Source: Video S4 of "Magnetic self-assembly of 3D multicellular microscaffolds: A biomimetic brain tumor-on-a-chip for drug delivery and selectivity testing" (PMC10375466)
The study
The authors build a brain tumor-on-a-chip from small 3D-printed scaffolds that carry different cell types. The scaffolds are made by two-photon lithography and coated with titanium-nickel-titanium layers, the nickel being ferromagnetic. The larger scaffold, a great dodecahedron (GD) with small indentations, carries glioblastoma cells; smaller tetrahedrons carry nonmalignant brain cells.

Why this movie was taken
It is one of the tests of magnetic responsiveness done with cells on the scaffolds. It shows a single detached GD bearing human glioblastoma U87 cells in liquid, with an external magnet. There is one panel, apparently transmitted light, with no fluorescent marker, so colours report nothing specific. The position of the magnet relative to the field is not stated for this movie. No clock or scale bar is visible in the frames supplied, and the frame interval is not stated; the standard GD measures about 209 × 240 × 200 µm (bounding box).

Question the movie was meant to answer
How, if at all, does a scaffold carrying cells respond to an external magnet, and what happens to the attached cells?

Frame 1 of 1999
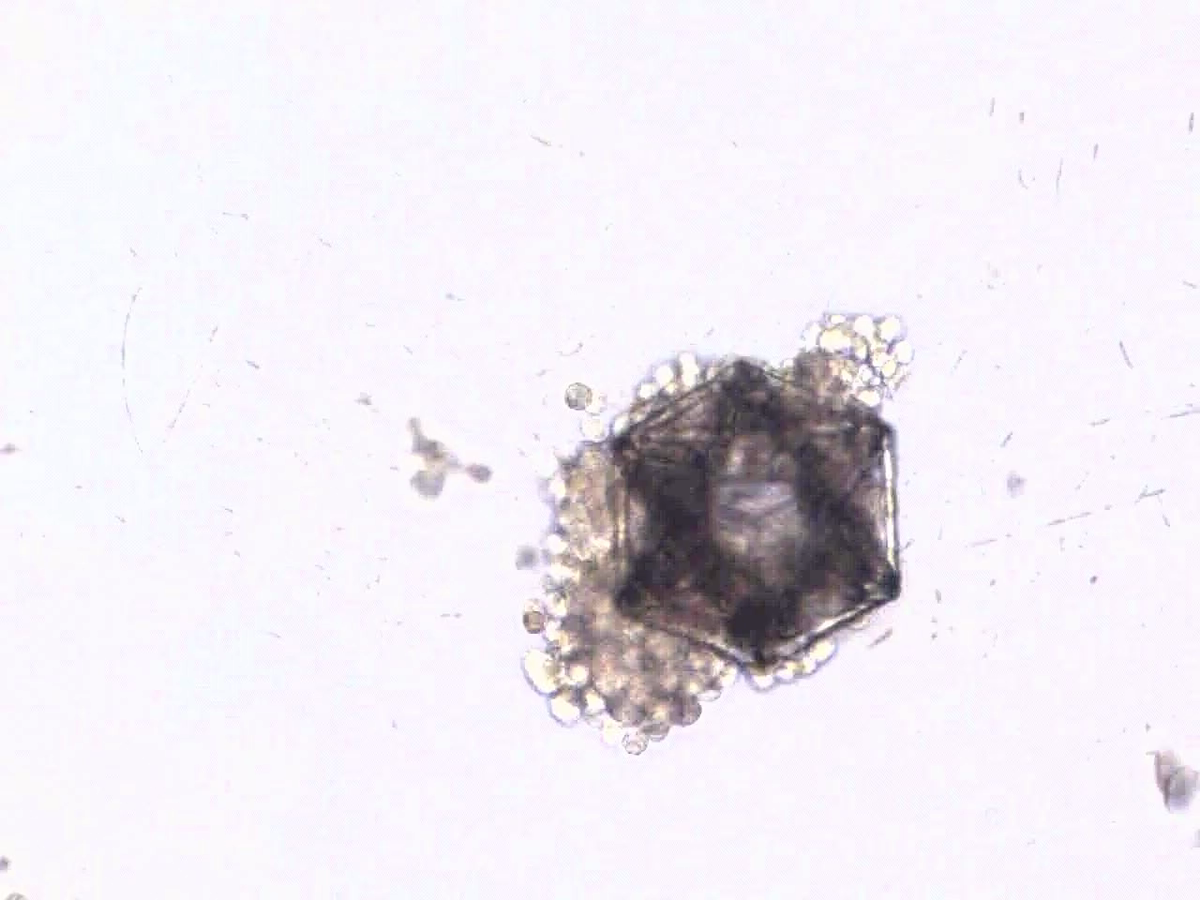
U87 glioblastoma cells are riding on a detached great dodecahedron whose thin nickel layer, between titanium films, is the only part expected to feel a magnet. Force should act on the metal and reach the cells only through their adhesions. U87 cells typically grip surfaces through integrins and hold one another through cadherins such as N-cadherin, so outer cells in a clump depend on cell-cell bonds as well as on the scaffold. The test is whether the magnet can pull or turn this cargo, and whether those bonds survive fluid drag.

At the start, the cells sit unevenly: a thick, multilayered mass covers one flank, a smaller cluster clings to the opposite corner, and only thin rows line some other edges. Judged against the roughly 200 µm scaffold, the units are about 15-20 µm, fitting single rounded cells. Their refractile, spherical outlines suggest little spreading at the margins, perhaps after detachment of the scaffold, though viability cannot be read here. The opaque body hides any cells in its indentations. A few round cells lie beside the mass, loosely held or already free, and separate clumps nearby offer a reference for motion. One frame cannot show whether the magnet is acting yet.

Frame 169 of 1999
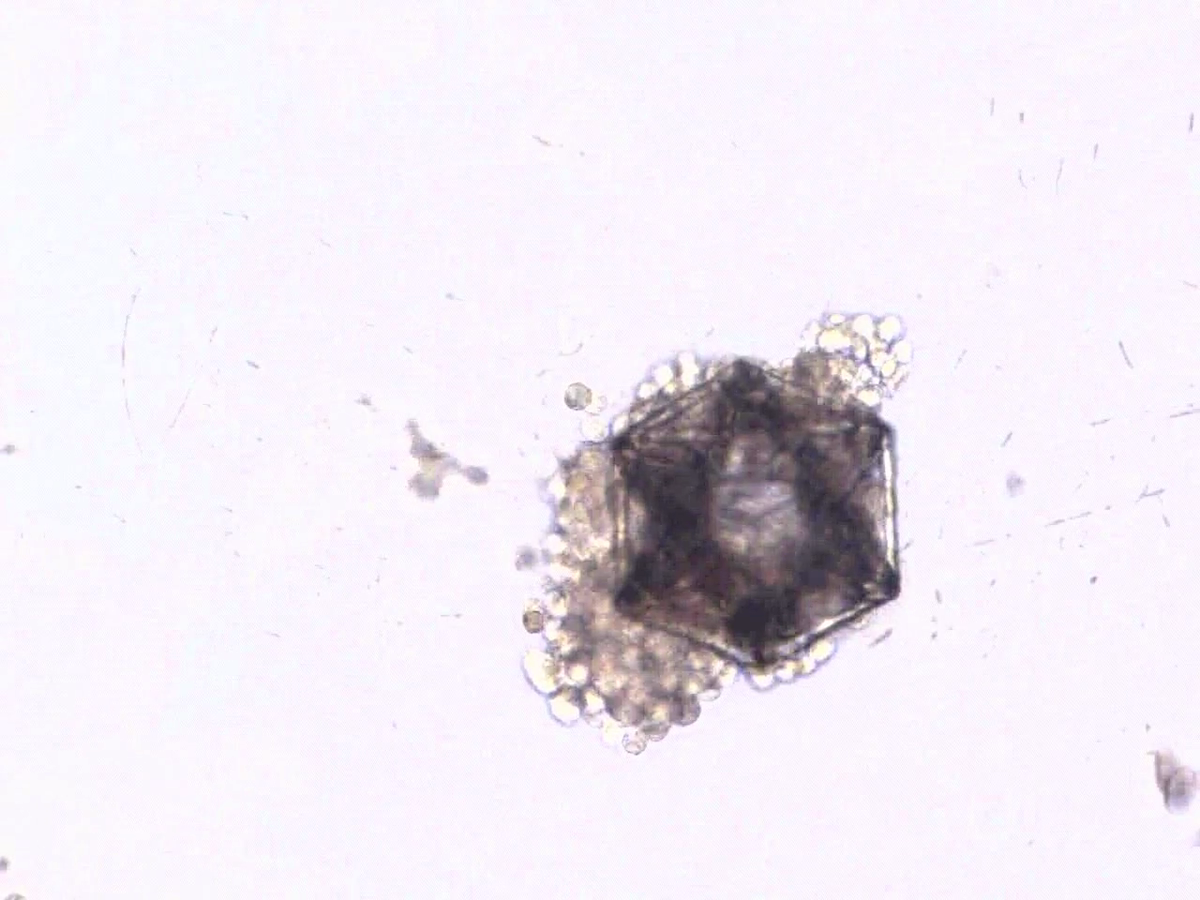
The cell-laden scaffold stays at rest through this stretch, so any magnetic force and torque reaching the nickel layer are either absent or too weak to overcome its weight, friction and adhesion to the surface beneath it. The scaffold keeps its position and orientation. Slight differences in shading over its central facet are too small to read as a tilt.

The U87 mass on the flank, the opposite cluster and the thin edge rows all keep their arrangement, with no cell seen leaving or joining. The separate clumps also hold still, which argues against appreciable bulk flow, so the cells' bonds have not yet been tested by drag. The round cells beside the mass stay put too, but in still liquid this cannot distinguish tethered cells from free ones that have settled. The interval therefore serves as a baseline: if the scaffold later moves while the detached clumps do not, that would point to force on the metal rather than a current.

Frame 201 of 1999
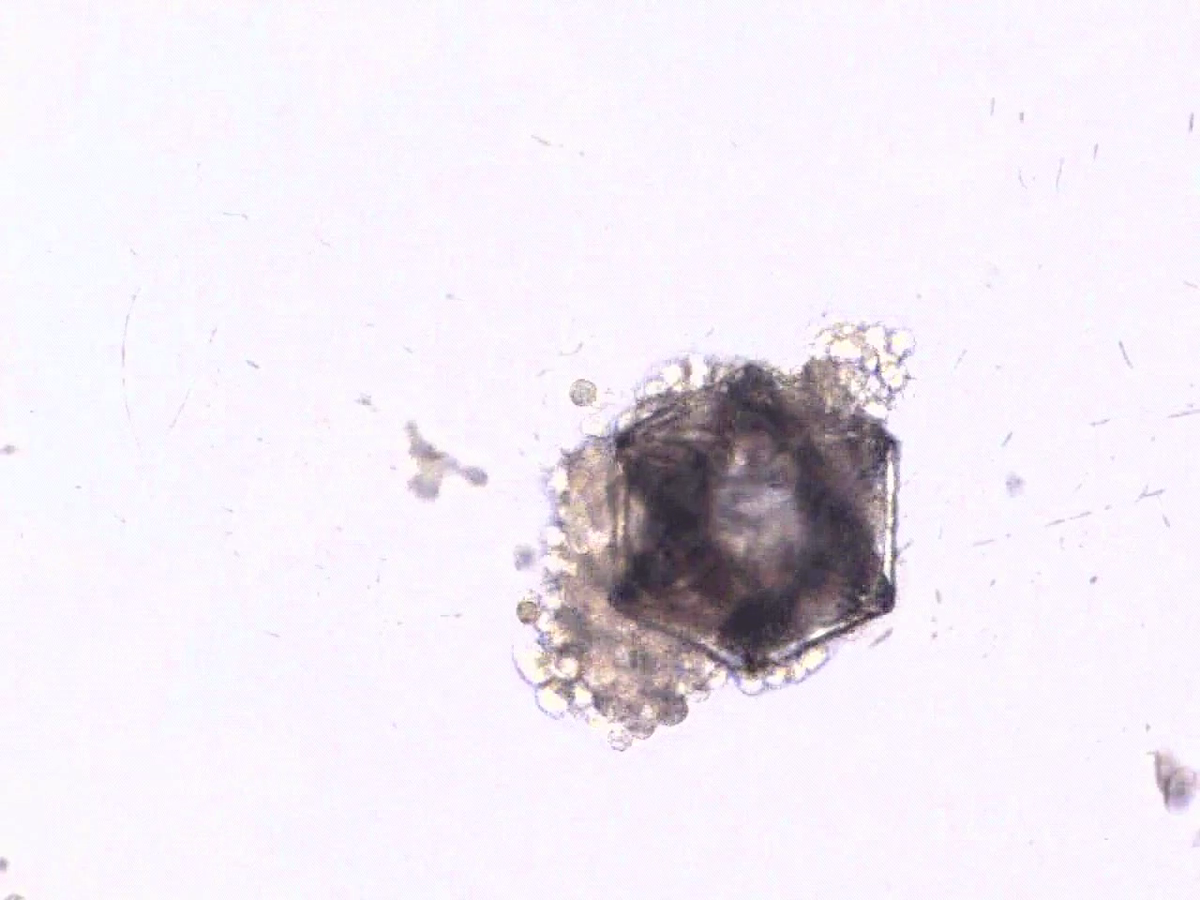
The cell-laden scaffold has begun to move: it turns about 3° clockwise, and its far corners shift by roughly 10 µm. The turn centres not on the scaffold's middle but about 50 µm off it, toward the flank that carries the large U87 mass, as if contact or drag were greater on that side. This would fit magnetic torque on the nickel layer. A field can twist magnetised metal toward alignment, whereas towing it requires a field gradient strong enough to beat friction and drag. The facets show no foreshortening, so the turn lies in the plane of the floor. The separate clumps barely move, which argues against a bulk current. The movie shows a new picture only every 40 frames, so the whole step appears at once and its true speed cannot be read.

The U87 mass, opposite cluster and edge rows turn with the scaffold, with no visible loss, so adhesions to the scaffold and between cells probably transmit this small rotation. The dark round cell at the mass margin keeps full pace. The round cell off the upper flank covers only about two-thirds of its rigid path, so its link is looser or it is merely dragged by adjacent fluid. A dark speck beside the flank stays nearly put.

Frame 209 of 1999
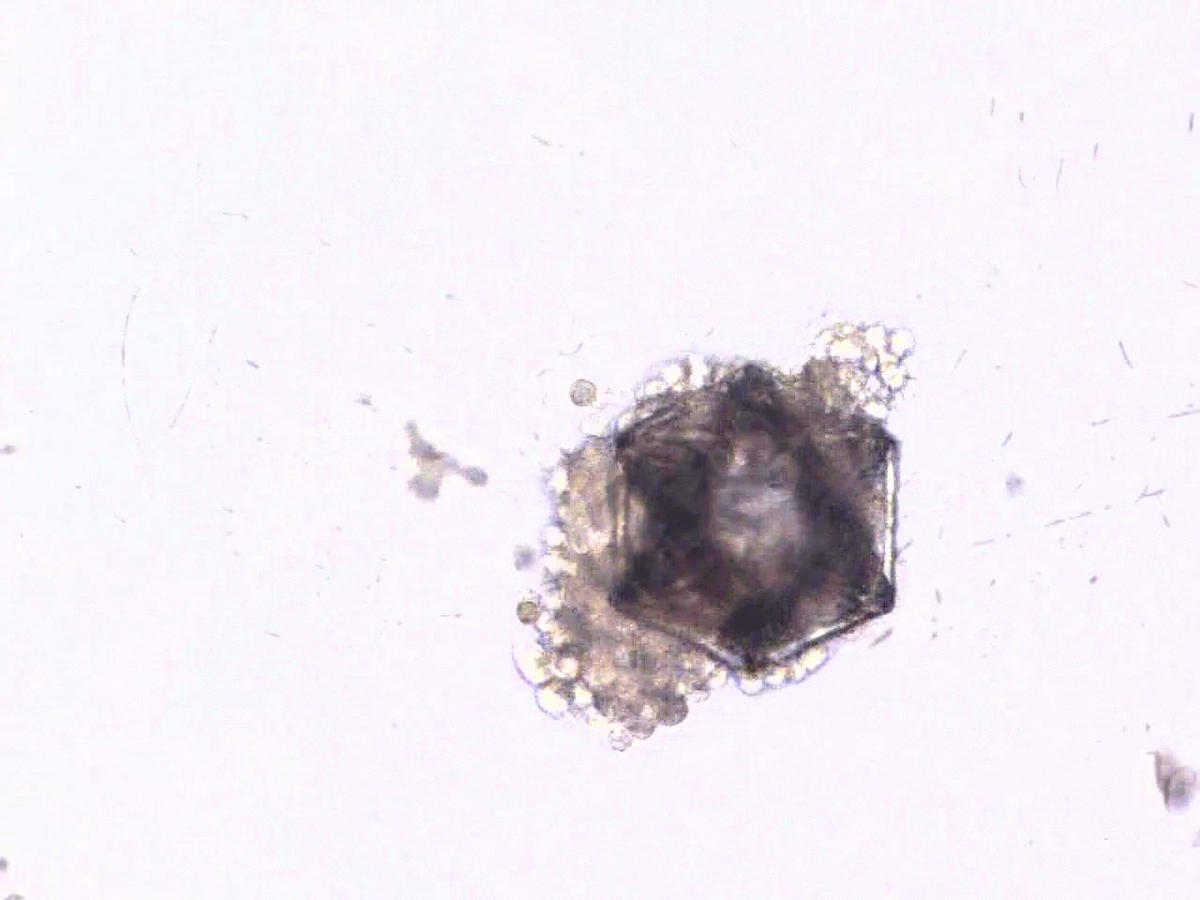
No new state of the cell-laden scaffold is recorded here: the picture is the same one shown at the end of the previous turn, because the movie repeats each image for about 40 frames. It therefore cannot tell whether the scaffold stopped, kept turning or sprang back after its first clockwise step, nor whether any cell was shed late. At this size viscosity dominates, so a turning body should have almost no coasting and should stop once torque is balanced or removed; that expectation is not tested by these frames.

The U87 mass, the opposite cluster, the edge rows and the round cells beside the mass are simply seen again in the pose of the first step. Whether the outlying round cell is tethered or was merely dragged stays open.

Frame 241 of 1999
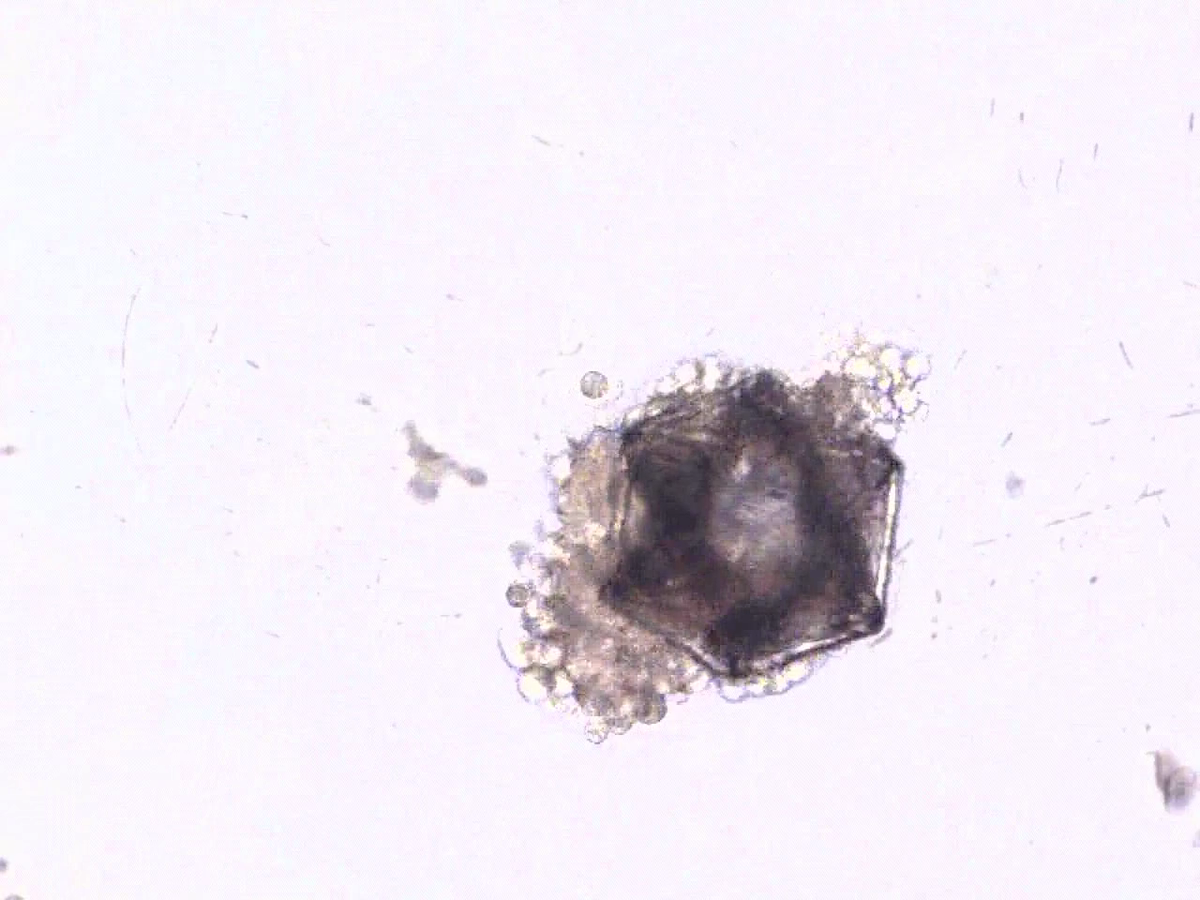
The cell-laden scaffold goes on turning clockwise, by 6°, with its centre moving about 6 µm. Only one new image separates this pose from the last, so it may be one continuous turn rather than a second step after a rest. A rotation that gathers pace like this fits metal being twisted toward a new field direction, probably after the magnet was moved; a caught corner letting go is also possible. The turn again centres off the scaffold's middle, toward the large U87 mass. The neighbouring clumps shift by about 1 µm or less, which favours a force on the scaffold over a bulk current.

The U87 mass, the opposite cluster, the edge rows and the dark round cell turn with the scaffold as one body, with no visible shearing or loss, so their adhesions bear this drag. The round cell off the upper flank falls farther behind, now about 4 µm short of its rigid position. It overlaps a pale refractile cell, which in turn adjoins cells on the scaffold edge, so a flexible chain of cell-cell contacts could be pulling it along, though entrainment by fluid would also make it lag. The dark speck is carried about 7 µm, close to half its rigid path, so it is not simply stuck.

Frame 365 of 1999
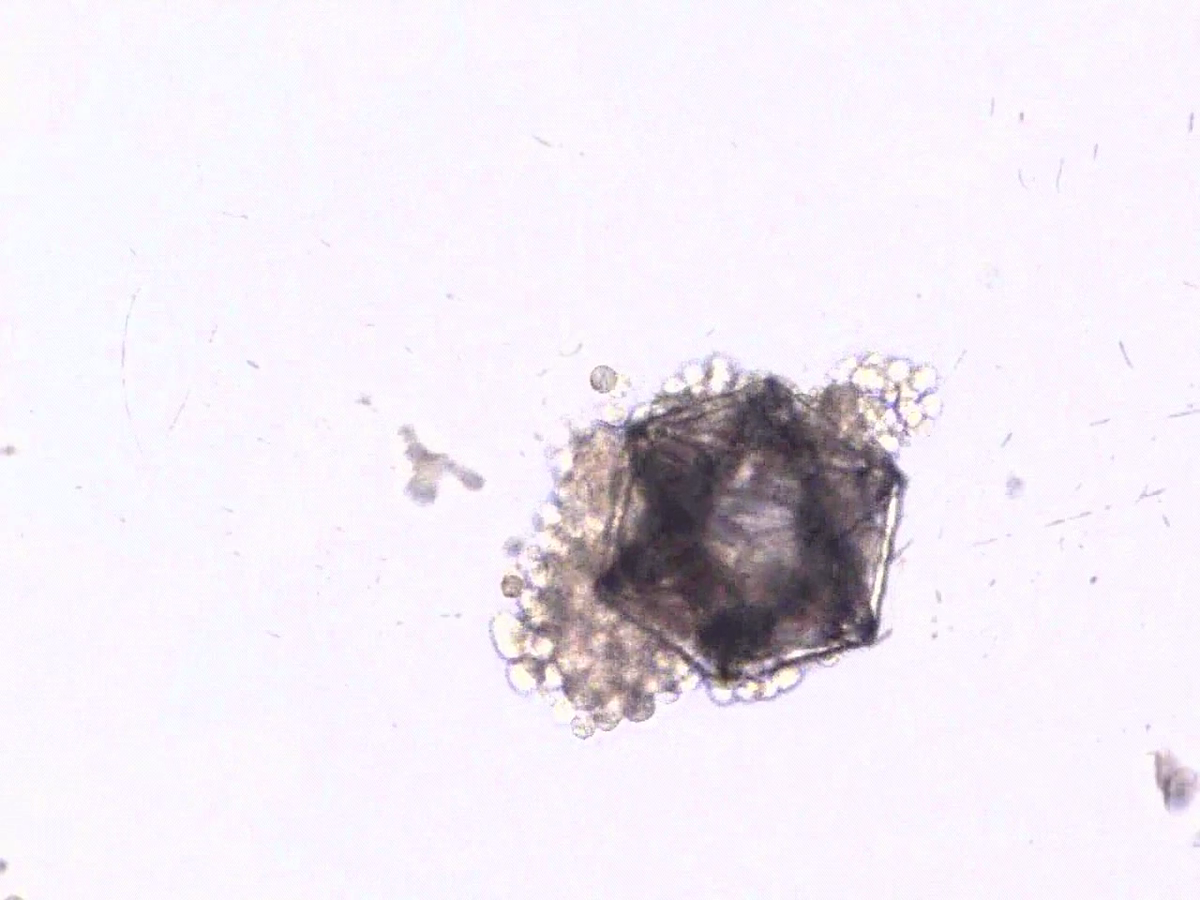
The cell-laden scaffold finishes its first clockwise swing, turning about 3.5° more in ever smaller increments: roughly 2.5°, then 0.7°, then 0.3° between successive images. The whole swing comes to about 13°. A rotation that fades smoothly like this is what viscous drag and weak restoring torque produce as magnetised metal settles toward a fixed field direction; slipping corners would more likely give irregular jumps. It therefore probably marks alignment of the nickel with a magnet that had been moved and then held, although the magnet is not seen. The facets show no foreshortening, so the scaffold has turned flat on its base. The nearest clump drifts a few micrometres on a path of its own, too little to suggest bulk flow driving the turn.

The U87 mass, opposite cluster, edge rows and dark round cell turn with the metal without visible loss. The round cell off the upper flank travels farther than a rigid cargo would, recovering 1-2 µm of its earlier lag as the scaffold slows. Fluid entrainment should only leave it behind, so this catch-up favours a flexible link, probably through the pale cell it touches. The dark speck follows about half its rigid path.

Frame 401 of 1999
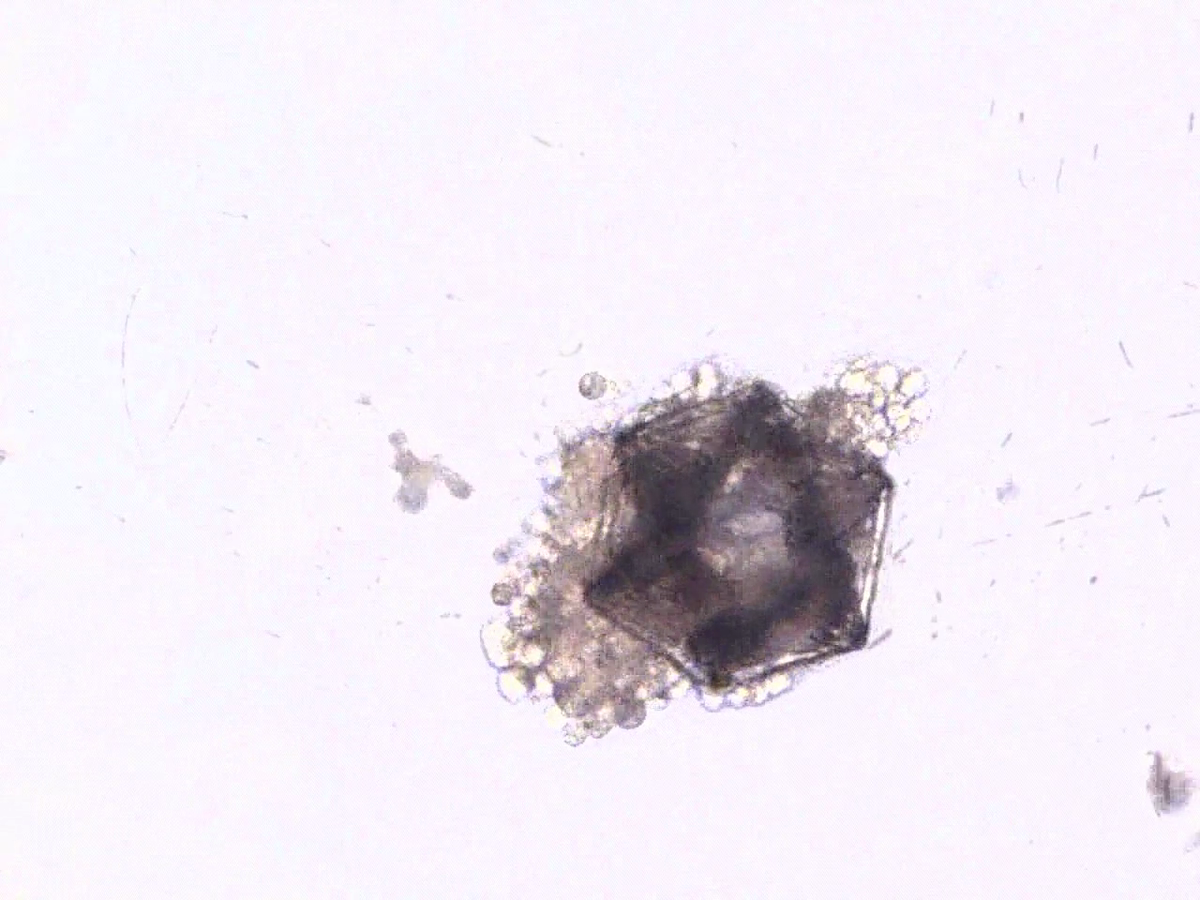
The cell-laden scaffold shifts about 9 µm in this one new image, but this step is not good evidence of magnetic towing. The separate clumps and the loose bodies move in nearly the same direction and by a similar distance, and the speck beside the flank goes with them. Cells without nickel should not follow a magnet, and a current would probably carry light clumps farther than a heavy scaffold. A nudge to the whole dish, perhaps while the magnet was handled, is more likely. The fine background marks stay fixed, but the same marks lie at the same places in the paper's other recordings, so they belong to the microscope and say nothing about the floor.

Beyond that shared shift, the scaffold turns back by only about half a degree and shows no foreshortening. This could be the start of a reversal or part of the disturbance. The U87 mass, the clusters and both round cells keep their places on or beside the scaffold, so a sudden displacement of the dish dislodges no cell.

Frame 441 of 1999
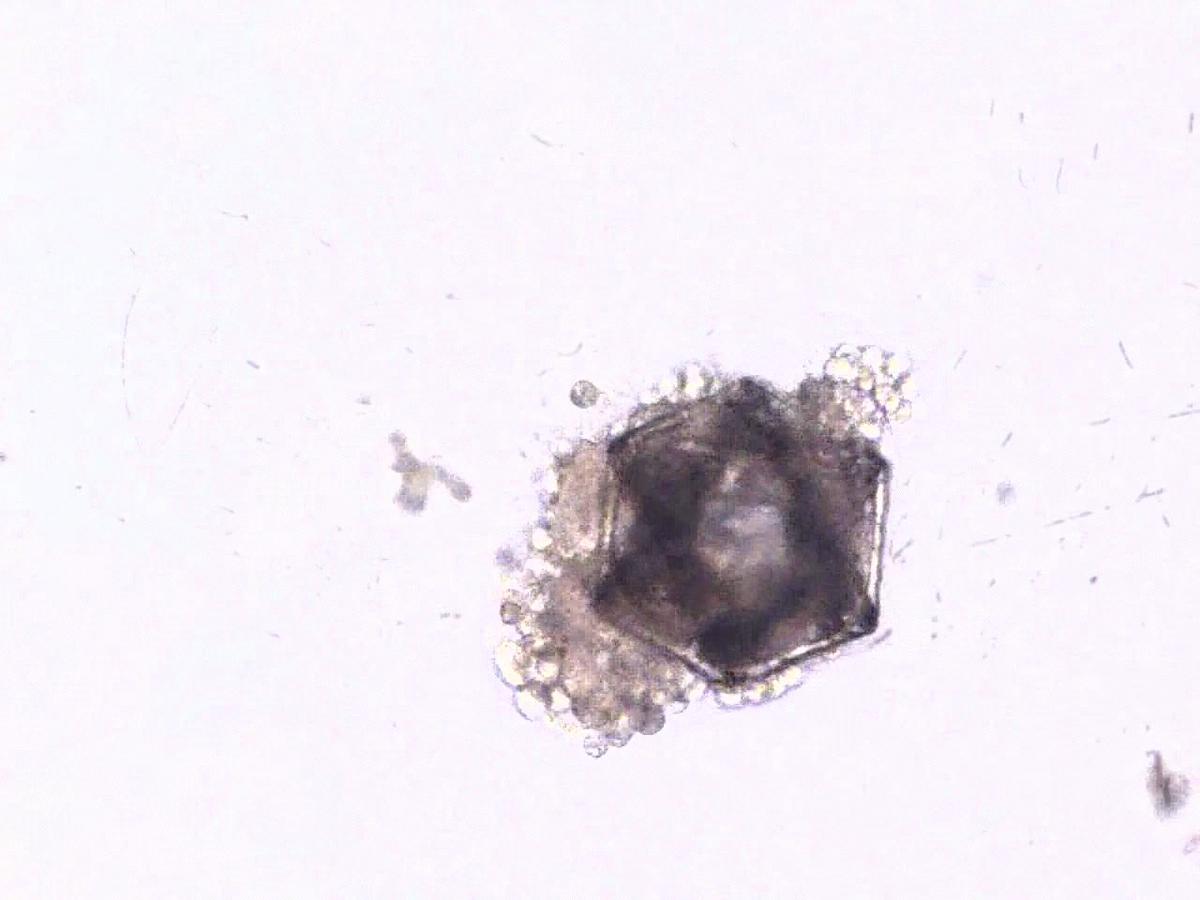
The cell-laden scaffold reverses: it turns about 5° counterclockwise, opposite to the first swing, with only about 3 µm of travel. Friction alone, working against a steady torque, should not reverse a turn, so the torque on the nickel has probably changed direction, most likely because the magnet was moved. The outline only rotates and is not foreshortened, so rocking onto another contact is an unlikely cause. The scaffold keeps to the floor and twists about a near-vertical axis.

The neighbouring clumps scarcely travel, which argues against bulk flow or another nudge to the sample. The U87 mass, opposite cluster, edge rows and dark round cell turn together without visible loss, so their adhesions withstand reversed drag as well. The round cell off the upper flank covers about three-quarters of its rigid path and now trails on the opposite side of its resting place. A lag that changes sides with the turn is expected of a loosely linked cell pulled through viscous fluid, and of an entrained one. A small blurred body beside the large mass moves only about 3 µm as the mass sweeps past it, so it is at most weakly coupled.

